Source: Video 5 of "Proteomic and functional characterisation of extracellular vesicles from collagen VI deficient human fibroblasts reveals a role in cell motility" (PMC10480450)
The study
The authors compare the proteins in EVs released by skin fibroblasts from healthy controls and from patients with collagen VI-related muscular dystrophy (COL6-RD), and test in a wound assay whether these EVs affect the movement of healthy cells.

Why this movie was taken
It is one of four conditions (untreated; EVs from control cells; EVs from a patient with an intermediate phenotype; EVs from a patient with a mild phenotype). Here healthy control fibroblasts were given EVs from the mild-phenotype patient for 24 h, then a silicone insert was removed to leave a cell-free gap of 500 µm. Red is CellTracker Deep Red, a whole-cell dye; the EVs are not shown. White balls are Imaris spots marking the centre of each tracked cell, and yellow lines are computed tracks, not cell structures. Single tilted 3D view, projected from 20 confocal sections (4.5 µm steps), one stack every 10 min for 17 h. The yellow-to-white colour bar is not explained; the scale bar label is hard to read.

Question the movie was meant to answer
How do healthy fibroblasts treated with these EVs move around the gap, in speed and in direction?

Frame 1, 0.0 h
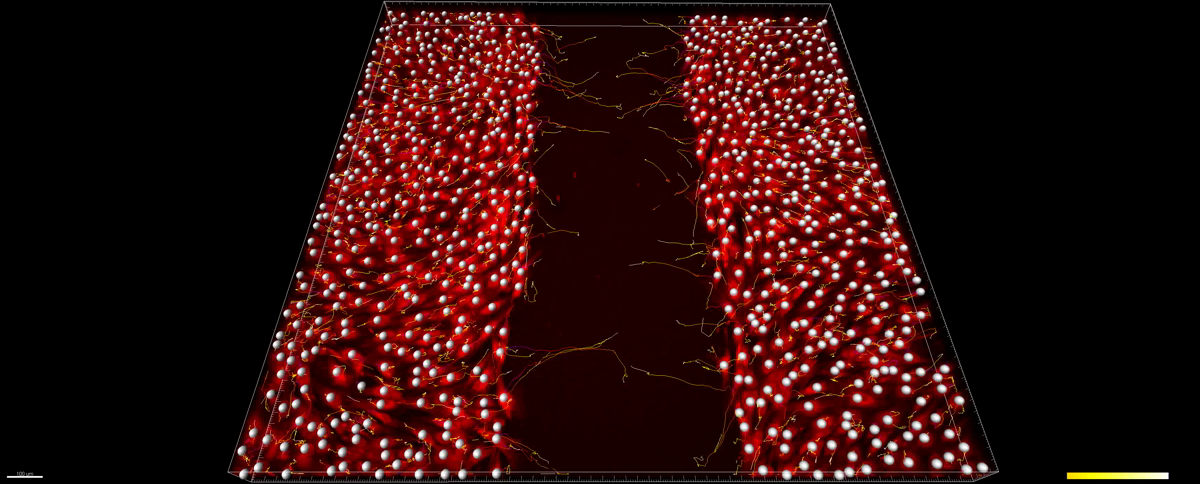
Two confluent sheets of healthy human skin fibroblasts face each other across a cell-free strip, just after the insert that kept them apart was lifted. Fibroblasts crawl by pushing out actin-rich lamellipodia, gripping the matrix through integrin adhesions and pulling the rear forward with actomyosin. In a crowded sheet, contact with neighbours restrains this (contact inhibition of locomotion); a free edge lifts the restraint on one side and biases protrusion into the open space. Because an insert crushes few cells, the main cue should be free space rather than injury.

These cells spent 24 h with EVs from a mild COL6-RD patient's fibroblasts. Such vesicles could carry matrix or adhesion proteins that alter grip or signalling, but any effect can be judged only against the other three conditions.

Migration has not visibly begun: CellTracker fills both sheets and the gap holds no tracked cells. Many margin cells lie parallel to the edge, probably moulded by the insert wall, while spindle-shaped cells deeper in align obliquely in local groups. The tracks already crossing the empty gap must be paths computed from later frames. They forecast longer, gap-directed travel by edge cells and mostly short, meandering movement in the interior.

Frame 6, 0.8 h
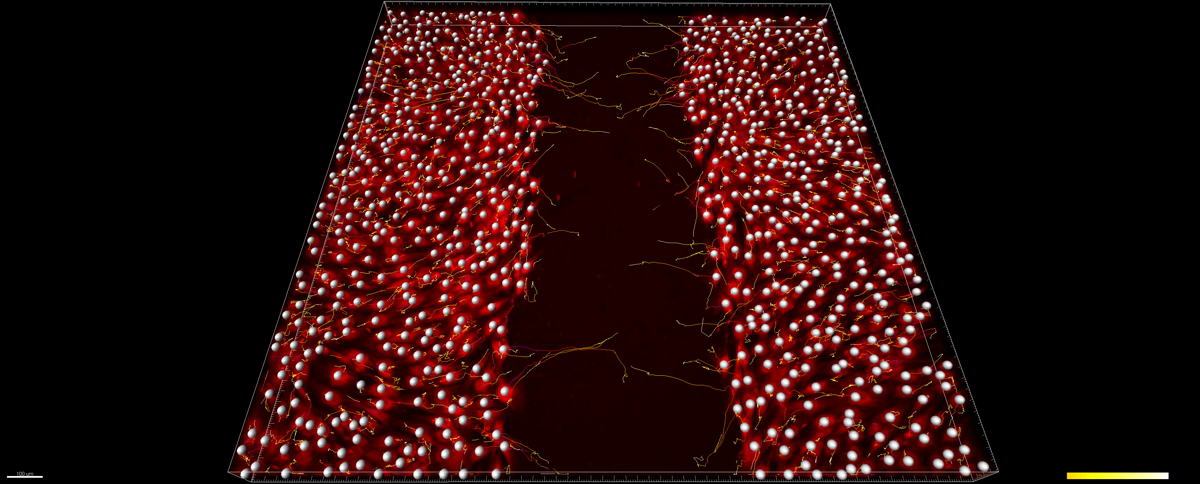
The fibroblasts are already starting to respond to the free edge, although the gap is still nearly its full width. Roughly one in five margin cells has moved its centre more than 10 µm into the gap in 50 minutes, most clearly at the far end, where cells of both sheets nudge outward and one or two on the first sheet cover 25-40 µm. The rest advance a few micrometres or less, and some slide along their edge rather than across it. Protrusion toward open space therefore needs no long lag here, at least in cells already suitably oriented. Slower cells probably first have to repolarise: Rac-driven actin assembly builds a lamellipodium on the open side, new integrin adhesions form there, and contacts behind and beside it loosen. None of these steps is labelled.

Deeper in, cells keep their local alignment and shift slightly in mixed directions, with no movement toward the gap, as expected while neighbours restrain them. The interior has not been recruited.

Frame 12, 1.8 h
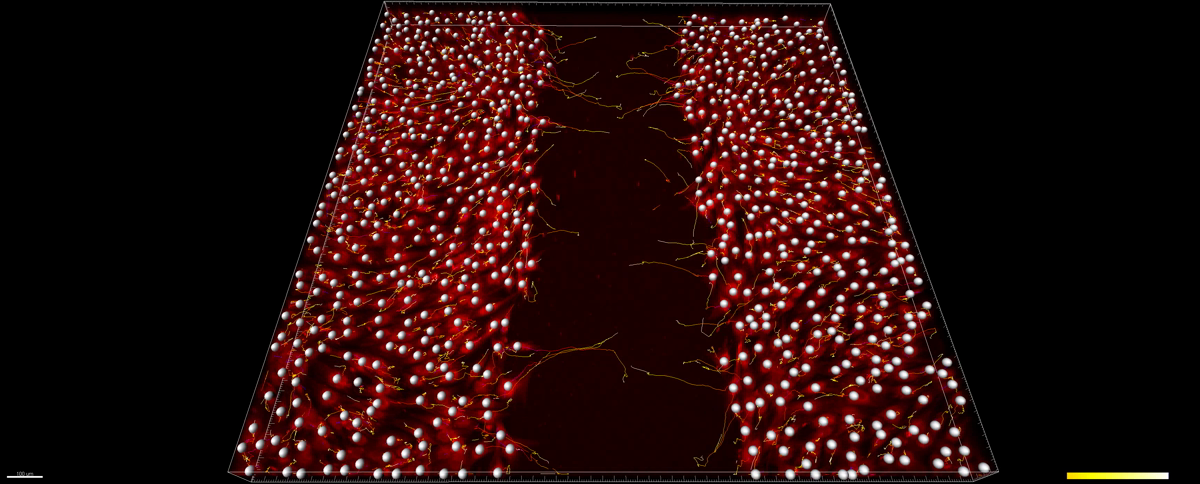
Margin fibroblasts continue into the free space, one at a time rather than as an even front. The clearest, in the near half of the first sheet, moves roughly 30 µm straight into the gap over this hour. A neighbour that began close behind it stays at the margin, so the two draw apart. At the far end, edge cells of both sheets creep on by another 10-20 µm. Averaged over both margins the advance is only about 6 µm, so the gap stays wide open.

This unevenness suggests that margin cells polarise at different times, probably depending on their original orientation and how firmly neighbours hold them. Fibroblasts have weaker, more transient junctions than epithelia, so a leader can detach without pulling a file of cells along.

Interior cells still make short, mixed-direction moves within their aligned groups, with no visible inward flow. The advance so far therefore looks like individual crawling at the edge, not pushing from behind.

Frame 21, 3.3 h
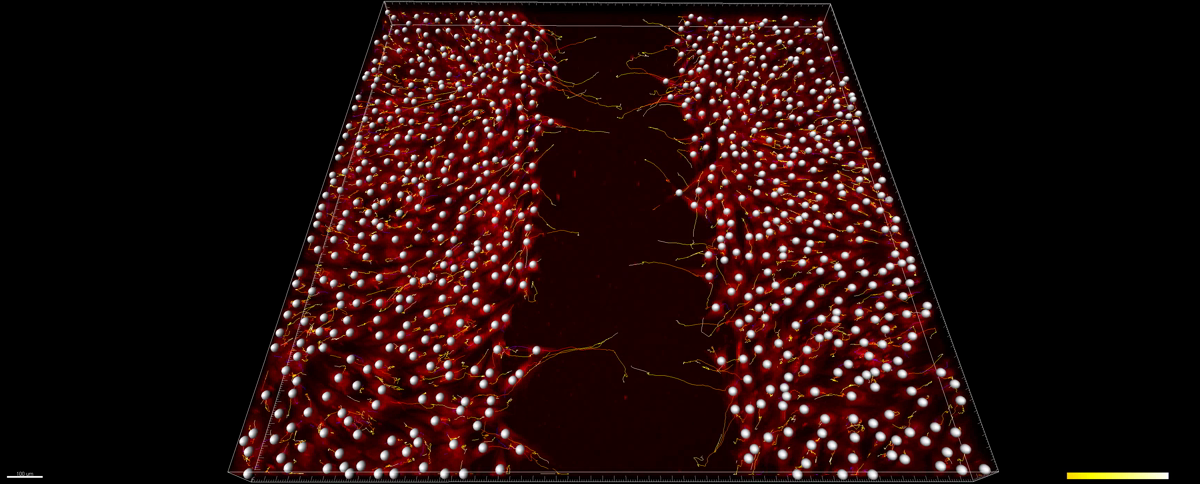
More margin fibroblasts are polarising into the free space from both sheets, still as separate cells rather than a connected front. At the far end of the second sheet one cell advances about 45 µm behind a dye-filled process. Midway along that sheet's edge, another fibroblast sends a tapered process some 90 µm into the gap while its own body stays at the margin. A tracked centre appears on this process at about 2.7 h, but no cell body lies there, so it marks the process. Protrusion has here run far ahead of translocation, which would need grip at the front and release or contraction at the rear; none of these is labelled.

The first leader adds about 45 µm in 1.5 h, almost all in the first hour, so its advance is intermittent; slow renewal of adhesions or a rear still held by the sheet could explain this. Just nearer along the same margin, another fibroblast elongates obliquely into the gap and its body moves along that new axis.

Most edge cells have moved little, and the interior still shuffles locally without net inward flow, so individual crawling remains the better explanation than crowd pressure.

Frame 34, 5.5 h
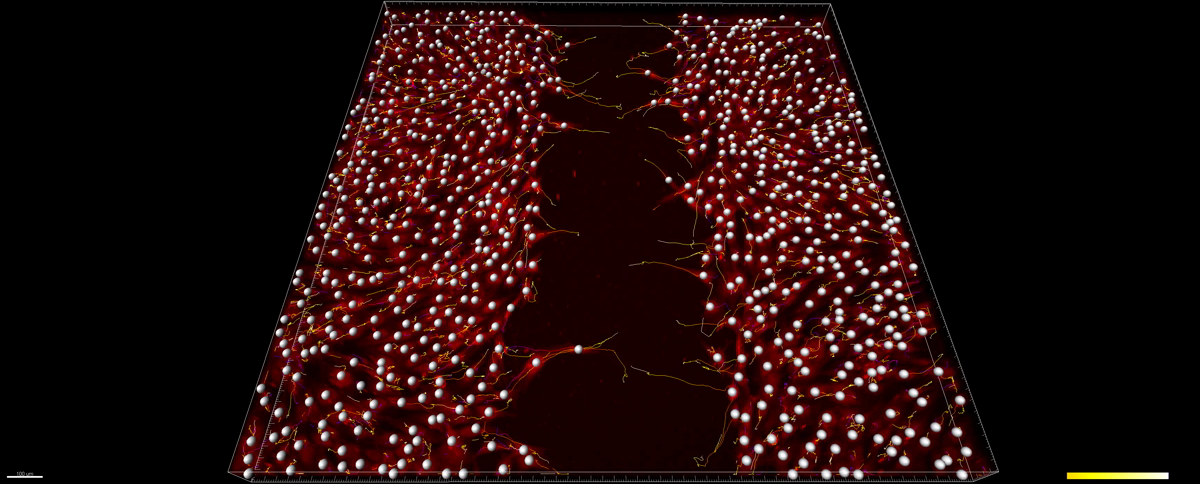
More margin fibroblasts have switched into directed crawling, but the gap is still being invaded by single cells and remains mostly open. The near-half leader is now the clearest runner. It advances roughly 100 µm in 2.2 h, fastest between about 4.3 and 4.8 h, and is trailed by a second margin cell elongated obliquely behind it. Having left most contacts behind, it probably meets less rear drag and less contact inhibition. At the far end, two second-sheet cells also cover about 60-70 µm.

Midway along the second sheet, two neighbours now have long processes that cross in the gap. The owner of the first process brings its body about 75 µm along it, mostly after 3.7 h, so translocation follows protrusion by more than an hour. The other cell's body moves only about 20 µm. The tracked centre out on these processes shifts from one to the other between 5.0 and 5.2 h with no matching change in the dye, so it is not a cell jump. Nearer along this edge, another fibroblast extends a process while its body barely moves.

The interior still shows no net inward flow.

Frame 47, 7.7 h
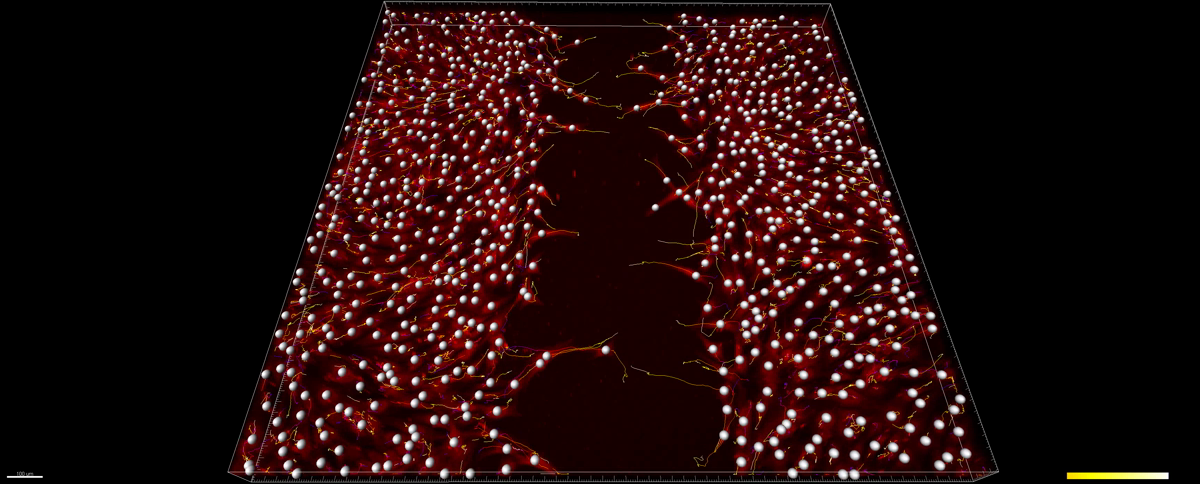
The fibroblasts are now invading from both sheets at several points, still as single cells or loose files rather than a front. The strongest run is at the far end, where a first-sheet cell covers about 95 µm, reaching roughly 65 µm/h near 7 h. Facing cells approach more slowly, and the distance between the most advanced bodies falls to about a third of the original gap, without contact.

The near-half leader adds about 60 µm in 2.2 h, most of it in the first hour, then nearly stalls. It faces open space, so crowding ahead cannot explain the slowing; a rear still attached, or slow adhesion renewal, could. The cell behind it creeps forward much less, so the leader is not simply towing it.

Midway along the second sheet, the first of the two crossing cells brings its body another 30 µm forward, but its process still reaches far ahead. A tracked centre shown near that tip from about 6.7 h lies on the thin process, not on a body. Other cells keep a process extended while their bodies barely move. The interior shuffles locally, so active edge crawling still explains the advance.

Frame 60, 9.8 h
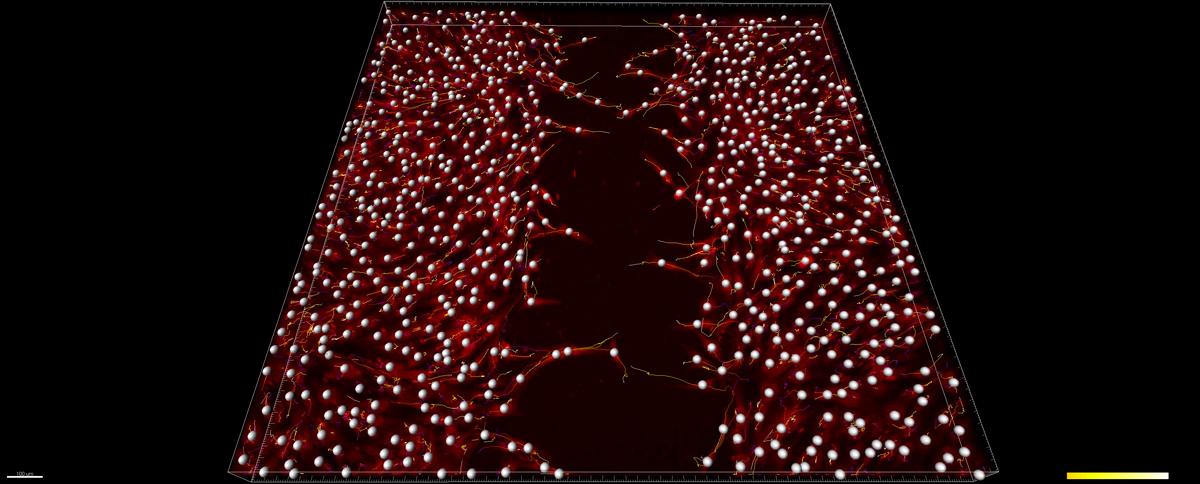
Different margin fibroblasts are now doing the running, while the gap stays open along most of its length. Midway along each sheet, a cell that had held a process in the gap moves its body along it. The one on the second sheet advances about 80-90 µm, although two tracked centres on it between about 8.0 and 9.0 h make this approximate; its counterpart opposite travels about 75 µm, mostly after 8.7 h. This supports protrusion and grip preceding actomyosin-driven translocation.

The crossing cells show the opposite outcome beside it. Between 8.0 and 8.2 h one loses roughly 80 µm of its long process within a single 10-minute step, and dye collects in its rounded body; grip at the tip probably failed while the cell was contracting. Its neighbour then begins moving its body out along its own process.

The near-half leader adds only about 20 µm, while an elongated follower closes in by about 40 µm. It may be following the leader's path or deposited matrix, though independent crawling fits too. A cell on the opposite margin now heads toward them, and at the near end of that margin two others crawl obliquely, partly along the edge. At the far end, facing cells are about a cell length apart. The interior shows no clear inward flow.

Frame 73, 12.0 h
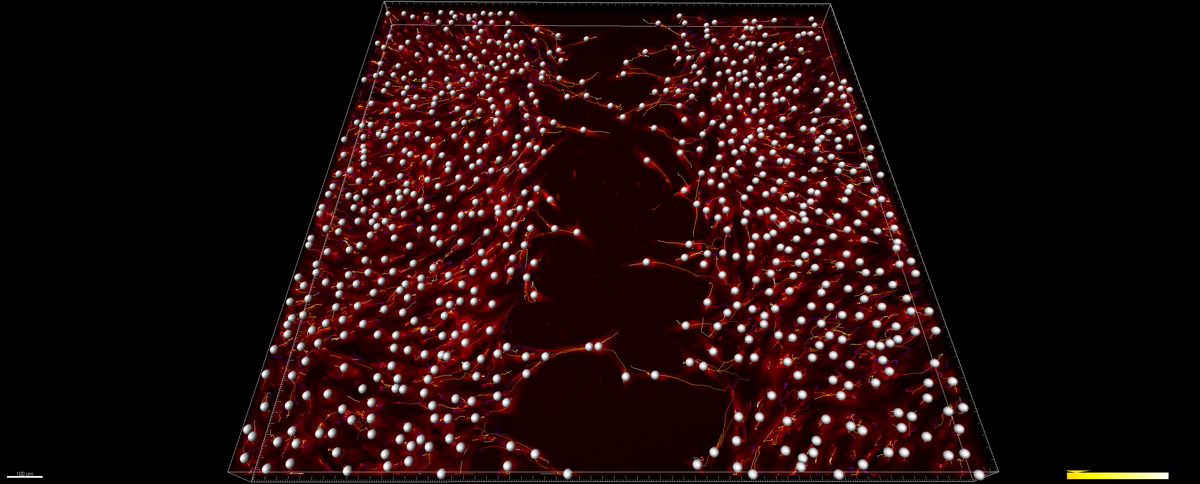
Fibroblasts from the two sheets are now meeting, again as individuals rather than fronts. At the far end, a cell from the first sheet advances until its tracked centre lies about 50 µm from a facing cell that barely moves. Elongated bodies at this distance probably touch, giving a first thin bridge, though CellTracker cannot show junctions.

In the near half, the stalled leader resumes between about 10.2 and 11 h but turns along the gap, then stops again. The cell crossing from the opposite sheet covers roughly 110 µm at a steady pace and ends about 70 µm from it. Contact inhibition could explain the leader's halt, but it turned while the other cell was still distant, so spontaneous repolarisation fits the turn better. The follower advances about 75 µm toward the leader's former position, consistent with guidance by its path or deposited matrix. It carries two tracked centres that keep a nearly constant spacing within one continuous dye-filled shape, so it may be one elongated cell rather than a pair.

The midway runners slow, especially on the first sheet, but the second sheet's remaining crossing cell brings its body about 65 µm along its process. The gap remains mostly open, and the interior shows no clear inward flow.

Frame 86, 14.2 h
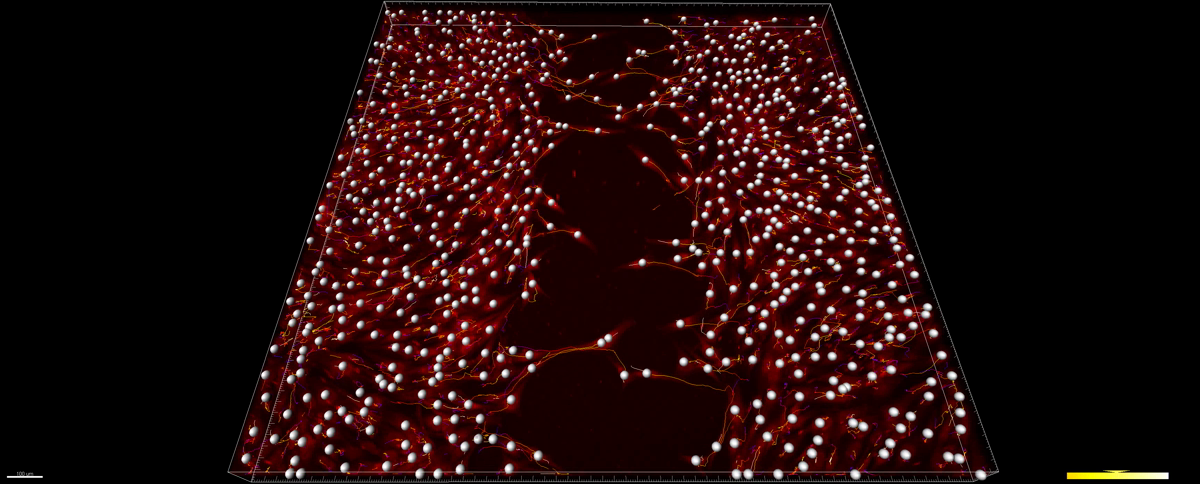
Most of the fibroblasts out in the gap are now pausing, and invasion continues mainly at the far end. There, the lead cell from the first sheet adds roughly 30 µm and another first-sheet cell nearby about 45 µm, and cells from both sides interleave into a loose mesh with probable, though unresolved, contacts.

In the near half, the crossing cell that had been moving steadily covers only about 20 µm, mostly before 12.7 h, then stops about 50 µm from the equally still leader. That is what contact inhibition would produce once their processes meet. Yet the midway runners on both sheets also stall while facing open space, so contact is not needed for a halt; weaker polarity or a tethered rear could suffice.

The elongated follower creeps about 30 µm obliquely onward without copying the leader's turn, which weakens my guidance idea. Behind the second sheet's stalled runner, a few margin cells edge outward by about 30 µm. The interior still only shuffles locally, and the gap remains largely open.

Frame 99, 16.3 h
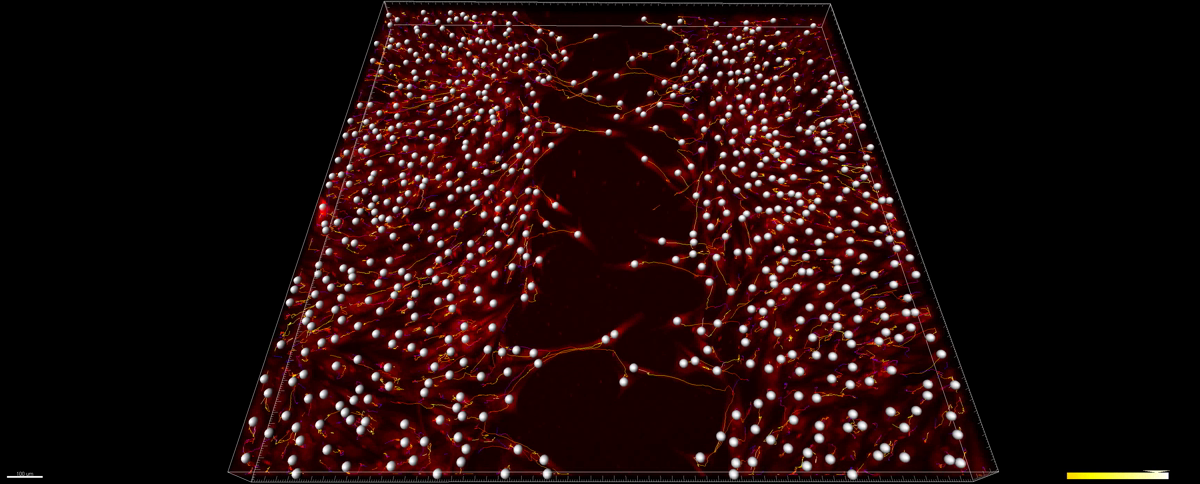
The fibroblasts out in the gap are still in a slow phase, but some pauses prove reversible. In the near half, the crossing cell stays put until about 15.7 h, then moves forward again over several frames, covering roughly 30 µm in 40 minutes, about its earlier crawling pace. This looks like resumed crawling rather than a sudden release. Its path takes it to about 40 µm from the leader, which weakens contact inhibition as the reason for its halt.

The follower creeps about 20 µm, while it holds a longer process pointing obliquely toward the second sheet, so protrusion continues although the body lags. The second sheet's midway runner restarts late, by about 20 µm, and the cell behind it advances somewhat more; the opposite runner stays still. At the far end, two first-sheet cells add about 35 and 60 µm, tightening the mesh there.

The interior still shuffles without net inward flow. After 16 h the gap is bridged loosely at the far end but largely open elsewhere; whether the EVs contribute needs the other conditions.

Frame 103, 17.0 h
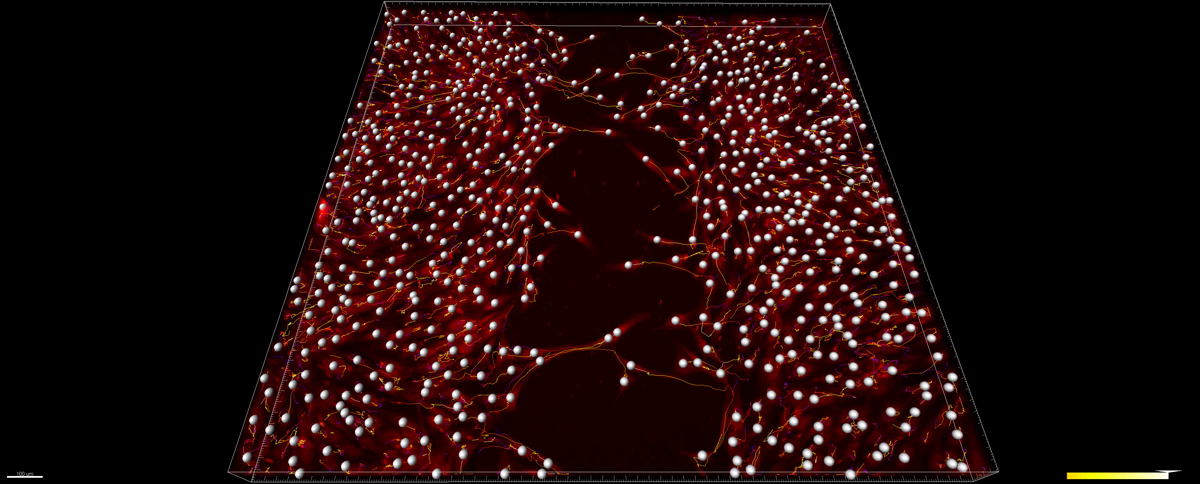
Over the last 40 minutes the fibroblasts remain in the slow phase, making only small moves. The second sheet's midway runner continues the restart seen earlier, gaining about 15 µm into open space, and a nearby cell advances by a similar amount. Their opposite counterpart stays still. These cells have plenty of free substrate, so how far each one goes probably depends on its own polarity and adhesion turnover.

In the near half, the follower creeps less than 10 µm. The leader is still and the crossing cell moves under 10 µm, so its late restart has already faded. The mesh at the far end is essentially unchanged, and the interior still shows no net inward flow.

By 17 h these cells have bridged the gap only sparsely, through intermittent, individually timed crawling. They moved mainly toward open space but sometimes turned, and roughly four-fifths of the gap area is still free of dye. Whether the mild-patient EVs altered speed or direction requires the tracks from the other three conditions.

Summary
Fibroblasts crawl by extending actin-rich protrusions, gripping the matrix through integrins and contracting the rear; crowding restrains them (PMC4509518) and a free edge releases them. These molecules are unlabelled here, so that machinery comes from other work. There was no clear lag: within the first 0.8 h some margin cells of both sheets, mainly at the far end, had nudged outward. Margin cells then left one at a time. Several extended a dye-filled process an hour or more before the body moved along it, and one such process collapsed. The strongest runs came at about 4-6 h (near-half leader), 6-8 h (a far-end first-sheet cell), 8-10 h (midway runners on both sheets) and 10-12 h (the crossing cell). By 12 h cells from opposite sheets were close enough at the far end to touch, and by 14.2 h they formed a loose mesh there. Most cells in the gap then slowed, with occasional restarts. The interior only shuffled locally, so active edge crawling, rather than pushing from behind, best explains the invasion. At 17 h roughly four-fifths of the gap was still uncovered.

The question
The movie answers this partly. Direction is clearest: margin cells tracked throughout ended on average about 90 µm further into the gap, with some turns and travel along it, while cells starting more than about 75 µm behind the edge gained nothing on average. Speed is highly intermittent. Margin cells advanced on average only about 6-7 µm/h until roughly 11-12 h, falling to 1-2 µm/h by 16-17 h; the best runners held about 50-65 µm/h for an hour. Perspective and scale make these approximate, and tracked centres sometimes sit on processes or double up on one cell.

One field per condition cannot show whether the EVs changed speed or direction. The companion movies show the same sparse single-cell invasion, with some margin advance already in the first hour. At 17 h about 60 tracked centres lie more than 50 µm into the gap here, against roughly 75 untreated, 75 with control EVs and 100 with intermediate-patient EVs. However, many interior centres disappear over time in the untreated and control-EV movies but not in the two patient-EV movies, so averages over all tracks would compare different mixtures of edge and interior cells. Replicates and edge-matched tracks are needed.

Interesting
1. Runners stall while facing open space, and some restart. Halting therefore need not require contact; a tethered rear, slow adhesion turnover or lost polarity could cause it. I am confident of the pauses, unsure of the cause. Image paxillin and a Rac activity reporter, and cut rear tethers with a laser.

2. A process can persist in the gap for hours with two outcomes: the body follows it, or, as between 8.0 and 8.2 h, some 80 µm of it collapses within 10 minutes and the body rounds. Protrusion and translocation may be separately limited, perhaps by the balance of tip adhesion and contractility. I am fairly confident of the collapse, unsure of the cause. Label nuclei and membranes in sparse cells, and vary myosin activity or matrix coating. Adhesion is a reasonable place to look for an EV effect, since exosomes promote adhesion assembly in cancer cells (PMC4435734).

3. In the near half a follower, perhaps one elongated cell carrying two tracked centres, retraces the leader's path but does not copy its turn. Deposited matrix could guide it loosely, or it may crawl independently. My confidence in guidance is low. Stain fibronectin and collagen VI along tracks, or plate fresh cells on decellularised paths, and compare path overlap with randomised tracks.

